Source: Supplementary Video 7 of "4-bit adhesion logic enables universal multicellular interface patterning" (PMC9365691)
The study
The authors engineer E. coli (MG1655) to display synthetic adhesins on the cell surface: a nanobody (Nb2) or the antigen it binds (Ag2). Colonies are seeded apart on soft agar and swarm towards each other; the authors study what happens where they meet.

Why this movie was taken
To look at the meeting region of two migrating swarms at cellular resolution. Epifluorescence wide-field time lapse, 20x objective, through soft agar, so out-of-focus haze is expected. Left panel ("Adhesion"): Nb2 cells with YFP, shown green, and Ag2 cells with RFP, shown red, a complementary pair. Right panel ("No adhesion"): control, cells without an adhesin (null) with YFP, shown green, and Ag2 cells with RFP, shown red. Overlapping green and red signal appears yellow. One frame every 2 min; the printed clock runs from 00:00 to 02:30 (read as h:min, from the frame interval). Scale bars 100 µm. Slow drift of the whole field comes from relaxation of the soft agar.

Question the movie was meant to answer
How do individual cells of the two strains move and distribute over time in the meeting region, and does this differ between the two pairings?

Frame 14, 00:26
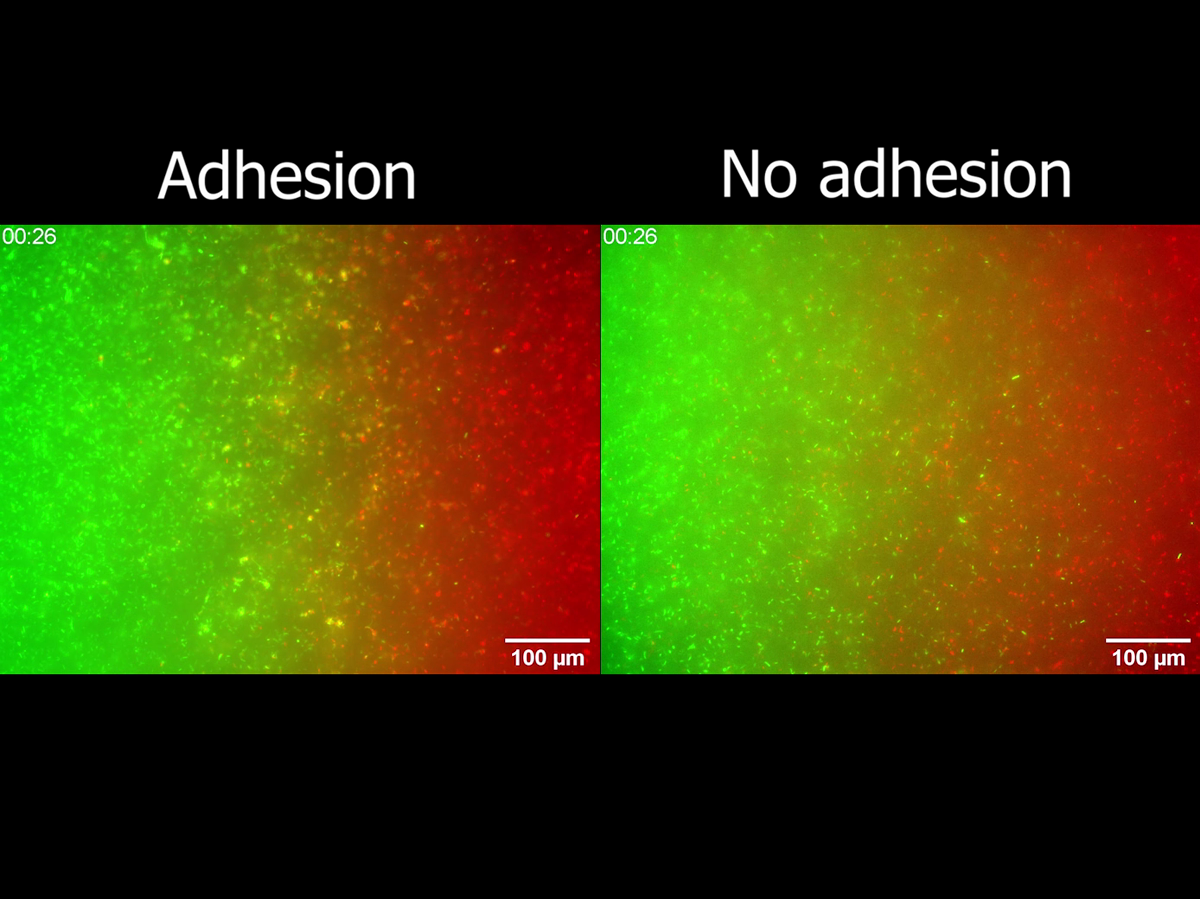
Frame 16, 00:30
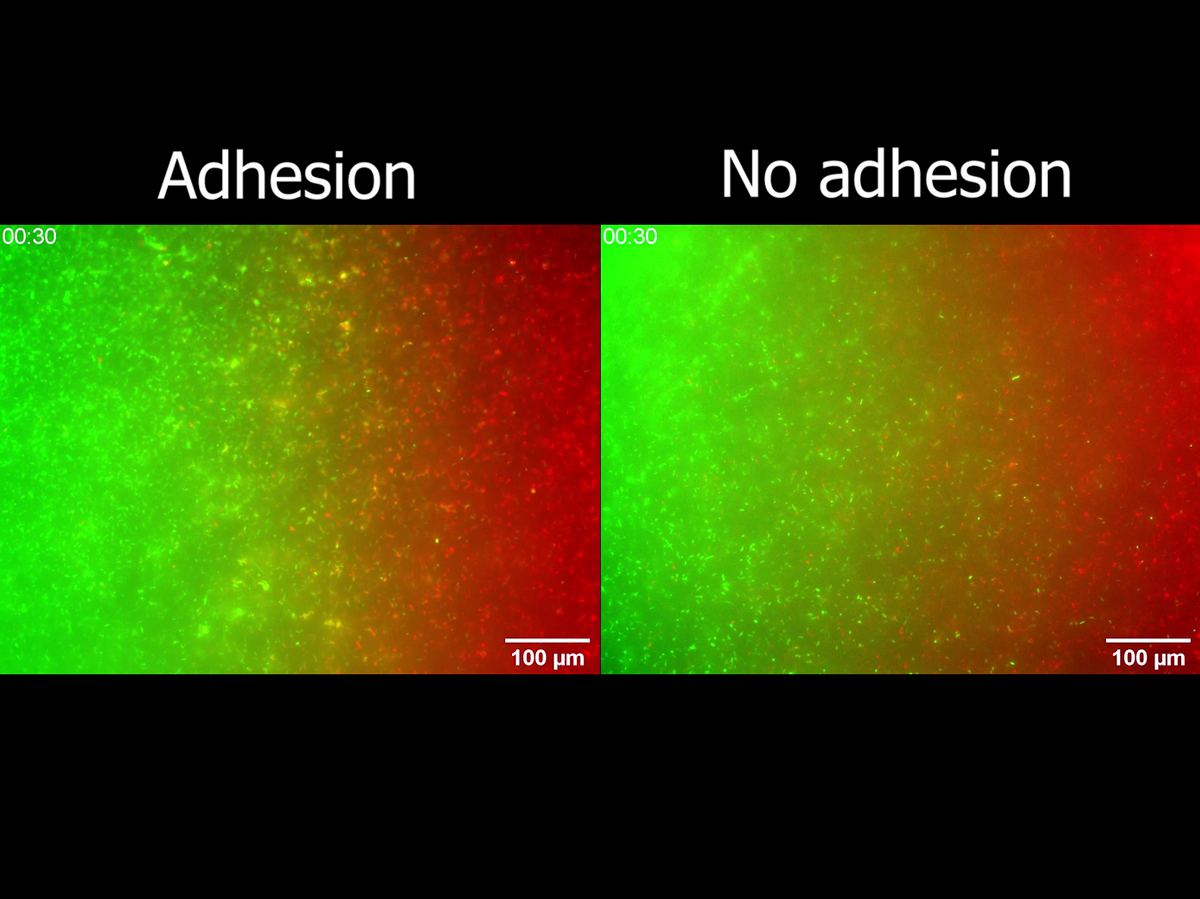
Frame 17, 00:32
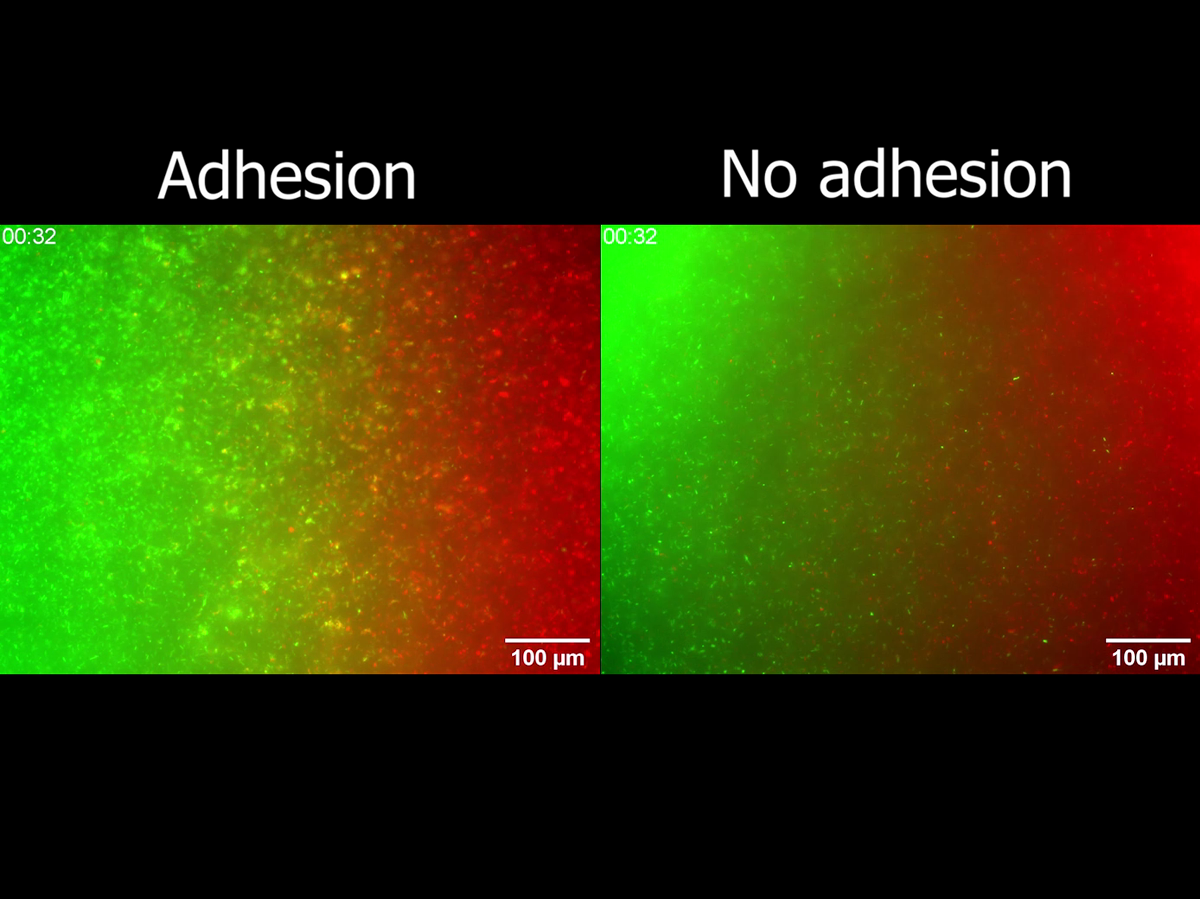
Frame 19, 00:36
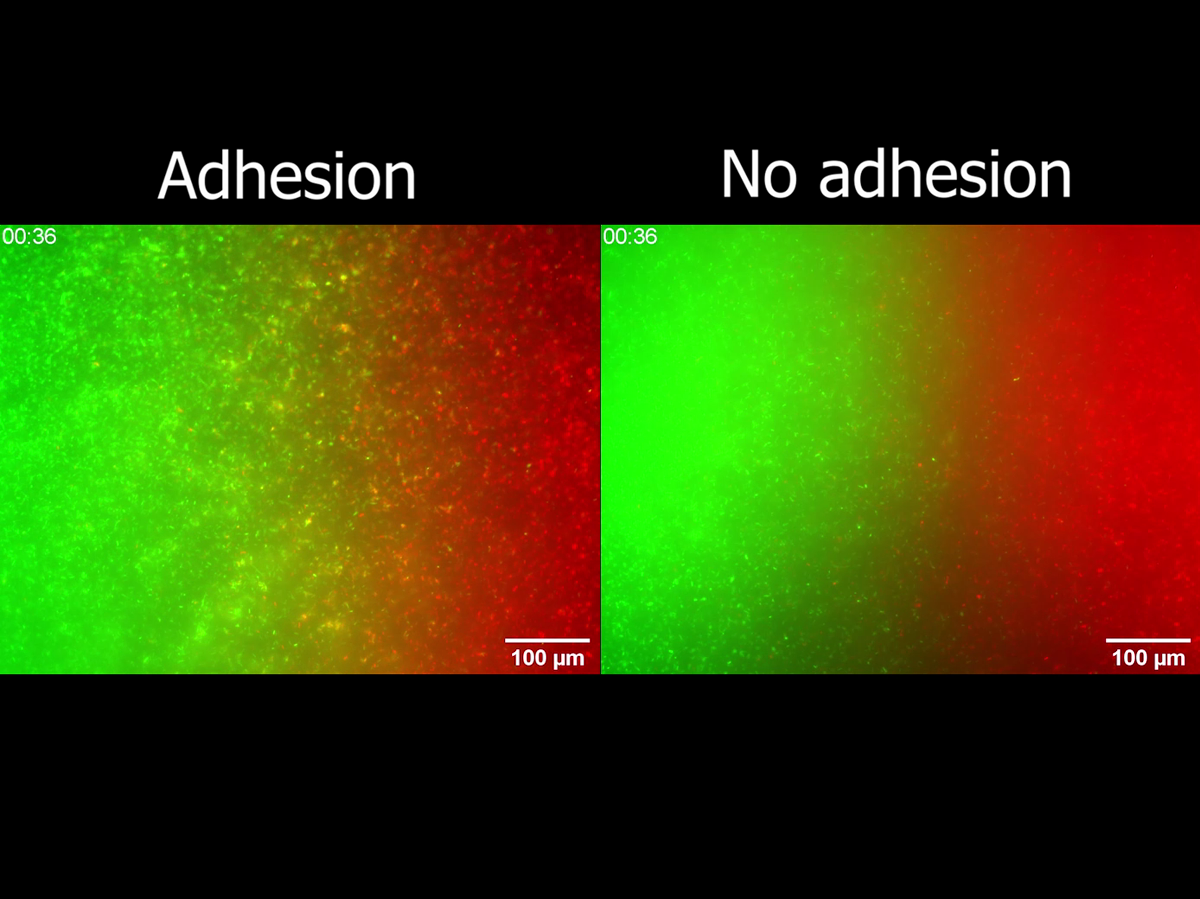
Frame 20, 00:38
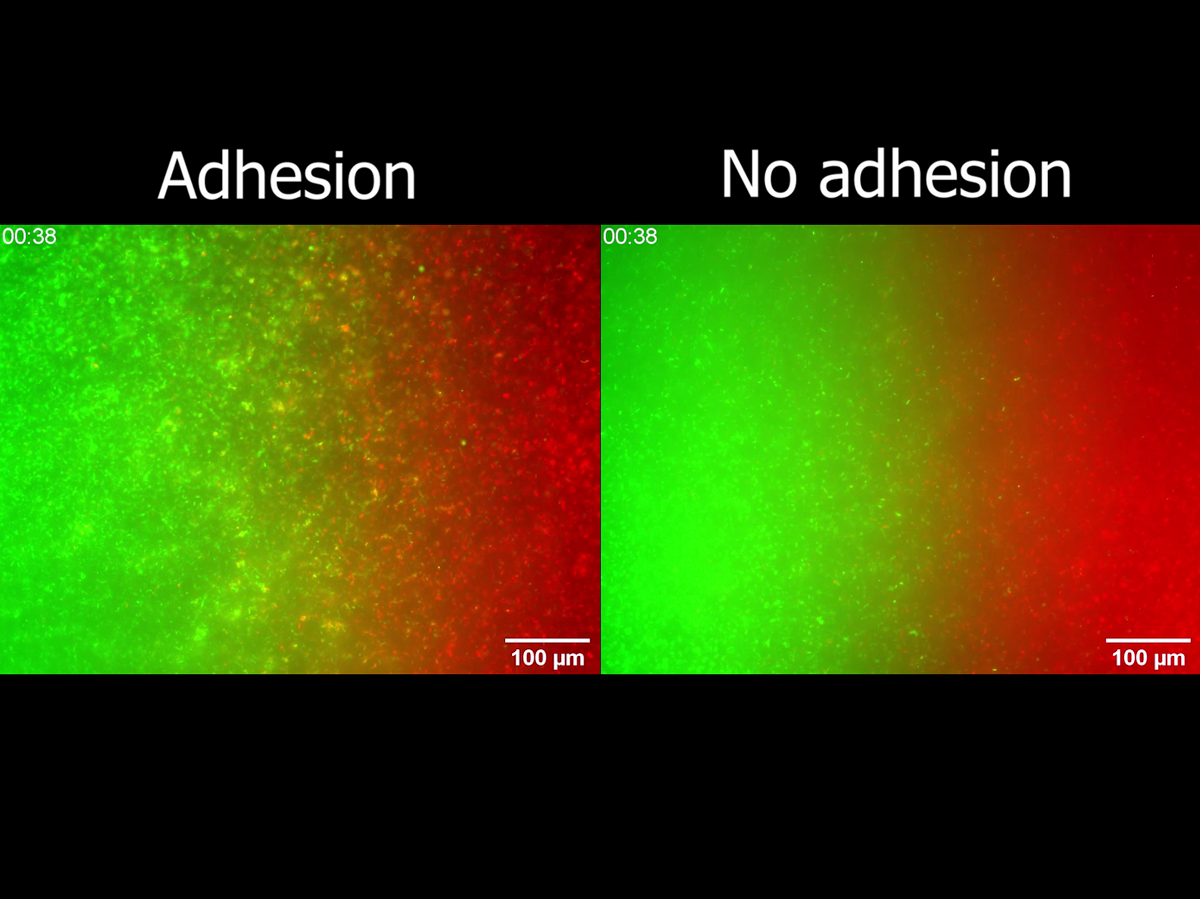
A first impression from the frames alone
Null and Ag2 haze sweeps along both flanks in near mirror image, like paired second chemotactic bands. Seen: diffuse YFP and RFP brighten together in the upper outer corners (00:28-00:34), spread down and inward by 00:36, are brightest low in both territories by 00:38, then even out by 00:42. My notes put the shift at about 150-170 µm in two minutes, while a lodged null body stays sharp and in place. Established: E. coli in soft agar can form successive travelling bands, and growth is far too slow to make this change. Inference: a dense second band of each strain crosses the field obliquely. The close synchrony of two independently seeded strains would mean they migrate at nearly equal rates, so carrying Ag2 costs little migration. That same symmetry is also the best reason to suspect an optical cause common to both channels. The background does not mention such bands.

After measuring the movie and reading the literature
Twin bacterial waves sweep along a colony boundary
In one recording, bright haze from two neighbouring, non-sticking bacterial colonies passes down both sides of their meeting line at the same time, most likely because each colony sends out a later wave of swimming cells, as the paper already reports for whole plates.

Two limits come first. The cause cannot be tested directly: there is no wide view of this plate, no raw frames and no non-chemotactic control. And a lead I raised earlier, that the bands re-sharpen the mixed boundary, failed its test.

Seen, in 1 control panel: haze of each strain brightens in its own upper outer corner, runs down its flank and evens out. The top/bottom ratio goes from 1.03 in both strains at frame 13 to 2.07 (YFP) and 1.80 (RFP) at frame 18, reverses to 0.78 and 0.79 at frame 20 and returns to 1.00 by frame 25. The strains follow each other at r = 0.99, with mirror tilts of 33° and 35°. The reader's 150-170 µm matches 149-165 µm for frames 19-20.

A shared optical change is unlikely: YFP rises while RFP falls upper left, and the reverse upper right, and the brightest lodged body is not blurred. Dimming of both channels in mid-field at frames 17-18 is unexplained, and YFP clips, so brightness is not read as density.

Inferred: a later chemotactic band from each colony. In Video 1 each colony sends a weak ring and, about 45-50 min later, a bright one; bright rings meet and run out along the midline. Video 9 shows successive fronts by eye. A field about 3 mm off axis would see mirror-image oblique bands at about 176-186 µm per two minutes. Against this, the clean step was slower, and Video 1's own crossing point moved faster, about 270-340 µm per two minutes at comparable distances. Direction and symmetry fit; speed fits only roughly. Which band it is remains open.

Low cost of Ag2 does not follow from synchrony. A meeting line is where arrivals coincide, so synchrony mainly reports similar intervals in one plate. The paper measured null and Ag2 directly, with overlapping errors, n = 3 each.

The re-sharpening lead: measured without dependence on display gain or offset, the YFP edge narrowed from about 265 to 186 µm but the RFP edge widened from about 213 to 242 µm, and noise-scaled dot shares showed no dip. I withdraw it as a finding.

The paper reports multiple chemotactic waves and simulates paired second waves, without mentioning this passage in Video 7. The nearest outside paper, PMC4032360, describes opposing wave series of two E. coli strains that stay largely apart. What is left as new is one undescribed cell-scale view of a process the authors already know.

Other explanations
Shared optical cause (lamp, condensation, defocus): about 5%. For: mid-field dims in both channels together. Against: opposite-sign changes at the same pixels; brightest lodged body not blurred.

Display processing alone: about 3%. For: levels jump at f17-18, YFP clips. Against: a global gain or offset cannot make a moving oblique lobe or reverse the top/bottom ratio in both strains. It probably contributes to apparent brightness and contrast.

Liquid flow under the coverslip: about 5%. For: plate covered and inverted. Against: one flow should move both colours alike, whereas the two fronts are mirror images; fixed texture does not move.

Oxygen-driven band under the coverslip: about 5%. For: the coverslip limits air. Against: symmetry about the strain line and rings in Video 1. Not testable here; it would still be a migrating band.

Growth: excluded as the main cause; doubling is about 14 min and the sweep takes about 6-8 min.

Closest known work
PMC9365691 (source; main text by passages, supplement in part): the same paired successive waves at plate scale and in simulation. Left as new: only a cell-scale view of one such passage in the control, undescribed by the authors.

PMC4032360 (opened by keyword passages), nearest outside paper: two labelled E. coli strains enter a patchy microhabitat from opposite ends as a series of waves, collide, and stay largely segregated with some mixing. Same: successive opposing bands keeping to their own side. Differs: 1-D microfluidic patches; here an off-axis meeting line in soft agar.

PMC4829188 (opened by keyword passages): two E. coli subpopulations travelling together; not opposing bands.

PMC12114501 (abstract only): gaps between H. pylori colonies.

Adler 1975 and Croze 2011: known only from the reference list, not opened.

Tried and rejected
Re-sharpening of the boundary, claimed in my first version at 0.45, is withdrawn as a finding after a check. The parallel with the Adhesion panel is withdrawn too: there YFP width rose 194 to 220 µm but RFP fell 220 to 195 µm over f1-14, and its earlier slope decay is display-sensitive. RFP dots on the YFP side never recover with fixed thresholds (0.25 to about 0.12), also against a sharpen-then-remix cycle. First grids used wrong panel bounds. Planar-front offsets (172-304 µm per 2 min) are degenerate. Too few lodged spots for a gain reference. Searches did not return Cremer 2019 or Croze 2011.

